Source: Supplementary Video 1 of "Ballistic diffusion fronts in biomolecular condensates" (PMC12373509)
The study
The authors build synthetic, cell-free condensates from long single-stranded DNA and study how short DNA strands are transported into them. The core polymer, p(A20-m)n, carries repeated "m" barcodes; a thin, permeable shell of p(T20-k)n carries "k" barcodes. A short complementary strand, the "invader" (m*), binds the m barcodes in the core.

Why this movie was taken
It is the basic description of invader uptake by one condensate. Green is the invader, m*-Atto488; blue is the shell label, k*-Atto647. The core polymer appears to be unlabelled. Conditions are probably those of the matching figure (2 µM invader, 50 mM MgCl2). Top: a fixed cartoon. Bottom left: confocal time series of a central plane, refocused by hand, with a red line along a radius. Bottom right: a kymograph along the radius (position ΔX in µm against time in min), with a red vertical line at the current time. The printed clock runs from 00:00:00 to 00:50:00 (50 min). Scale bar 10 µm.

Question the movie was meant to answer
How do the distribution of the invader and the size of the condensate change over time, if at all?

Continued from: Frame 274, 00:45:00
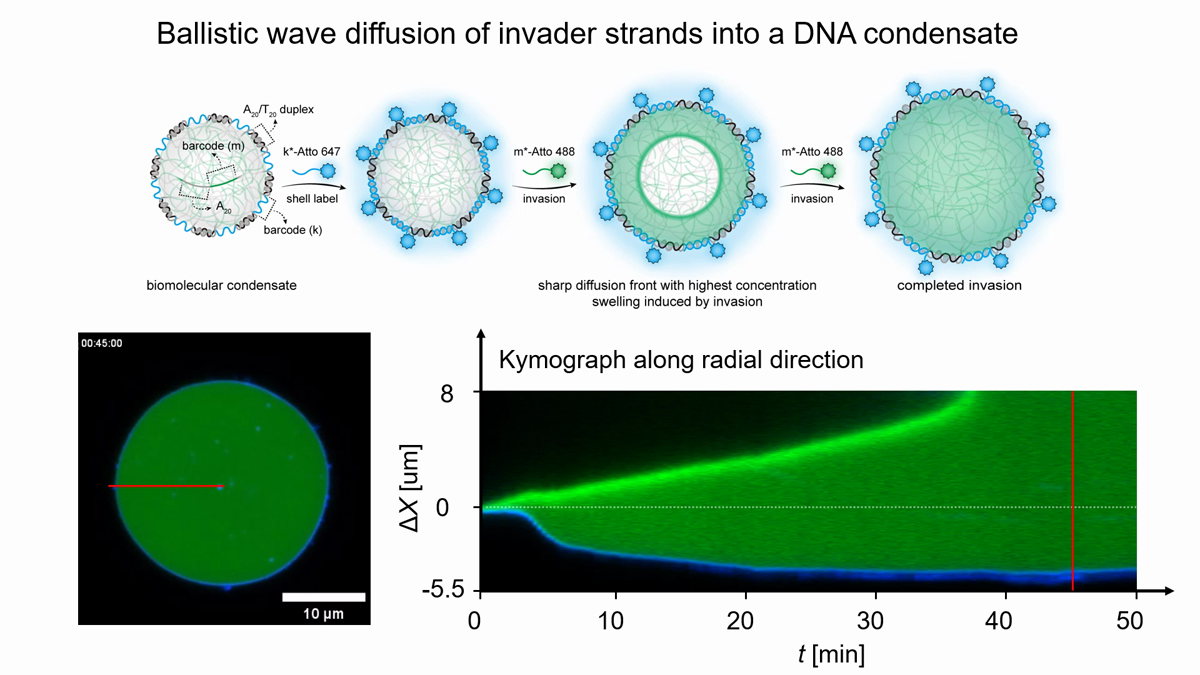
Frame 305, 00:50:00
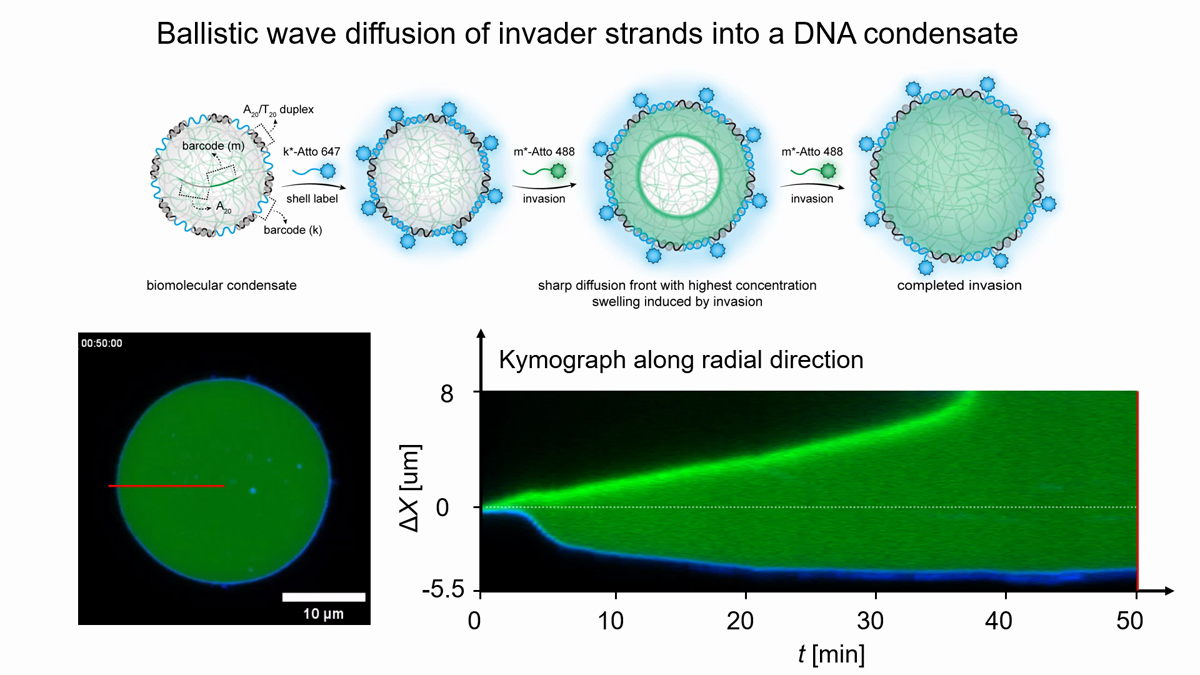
The condensate stays at its swollen, filled end state, with no further net uptake or growth visible. The m\*-Atto488 label remains even from shell to center, and the width holds near 25.5–26 µm. The shell edge shifts slightly inward along the kymograph, but the opposite side shifts the same way, so the whole condensate has drifted or been refocused rather than shrunk. Steady label means binding and loss are balanced; bound strands could still exchange with labelled ones from the bath unseen.

Overall, invaders filled the dense polymer as a sharp, bright wave that crossed the core in about 38 minutes. It advanced almost steadily at first, gathered speed gradually from about 00:14 and finished fastest at the center, while the converted polymer swelled about fivefold behind it. Rapid capture in dense polymer, followed by duplex-driven loosening, explains both the sharp ring and the dimmer, uniform interior. What sets the front's pace remains open, though neither a constant local rate nor diffusion through the swollen layer alone matches the whole course: varying condensate size and invader concentration would help separate supply from binding or network opening at the front.

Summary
The condensate is a dense droplet of long single-stranded DNA whose m barcodes capture m\* invaders that cross its thin shell. Related droplets have a concentrated poly-A core inside a thin shell crosslinked by A20/T20 pairing [PMC12423304]. At 00:00:00 invader had bound only a rim of the roughly 15 µm condensate. The layer thickened and began to swell within the first minute or two, then expanded fastest between about 00:02 and 00:06, with one side leading by about a minute. From the start to about 00:14 a narrow, bright m\*-Atto488 front moved inward at about 0.12–0.13 µm per minute, leaving an evenly labelled, dimmer layer behind it. It then gathered speed gradually, to about 0.18 at 00:26 and 0.25 at 00:34, and closed at the center at about 00:37–00:38. From about 00:39 to 00:50 label and size held nearly steady.

The likely mechanism is rapid capture in dense polymer, followed by stiff, charged duplexes weakening chain contacts and drawing in water. Swelling then dilutes the bound strands, which explains the bright ring and dimmer layer. A companion movie with a label in the core chains supports this: the core label stays nearly constant while the core shrinks, and drops sharply at the front. The k\*-Atto647 shell stretched but remained continuous.

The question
The movie answers the descriptive question clearly for this one condensate. Invader fills it from the outside in as a sharp wave, brightest at the front (00:08:20, 00:19:40), and ends nearly uniform (00:38:40, 00:50:00). The condensate widens from about 15 to 25.5–26 µm, roughly fivefold in volume if spherical; growth is fastest early, then slows and stops as invasion ends. The kymograph shows a nearly straight front path, steepening after about 00:30, which broadly fits the "ballistic" label printed on the movie. Because the condensate drifts along the radial line, the ring's own radius is the better guide, and it shows a gentler, earlier acceleration. The mechanism is answered only partly. Diffusion through the swollen layer alone predicts a fast start that did not occur, a constant local rate predicts no acceleration, and supply through the shell alone predicts too much. A combination, for example layer plus shell or bath, describes the path well but is not proven.

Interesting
1. Swelling trails binding: invaded polymer takes about six minutes to approach its final expansion, and one side leads. The network may need a threshold of duplexes, or time to relax, with local shell differences setting where it starts. The lag is clear; the cause is uncertain. In a companion movie of a shell-free condensate, swelling is even on all sides and shows no burst, which fits a role for the shell, but that polymer also carries palindromic stickers. Compare the same polymer with and without a shell, at several invader concentrations.

2. The front accelerates toward the center. Strands converging on a shrinking core could explain this better than a constant local rate; an off-center focal plane could exaggerate only the finish. The shell-free condensate's front also accelerates, so a shell is not required. I am moderately confident. Image full volumes across condensate sizes and invader concentrations, and measure mobility in the swollen layer with a non-binding strand.

3. The shell stays continuous while its area roughly triples, and the swollen polymer does not disperse. The shell may rearrange or unfold slack, while the core may be held by residual contacts or entanglement. Continuity is clear at this resolution; the mechanism is a guess. The shell-free condensate also stays intact after invasion, but its stickers may hold it. Bleach patches of shell and core labels to test rearrangement, and invade sticker-free condensates without a shell to see whether they disperse.

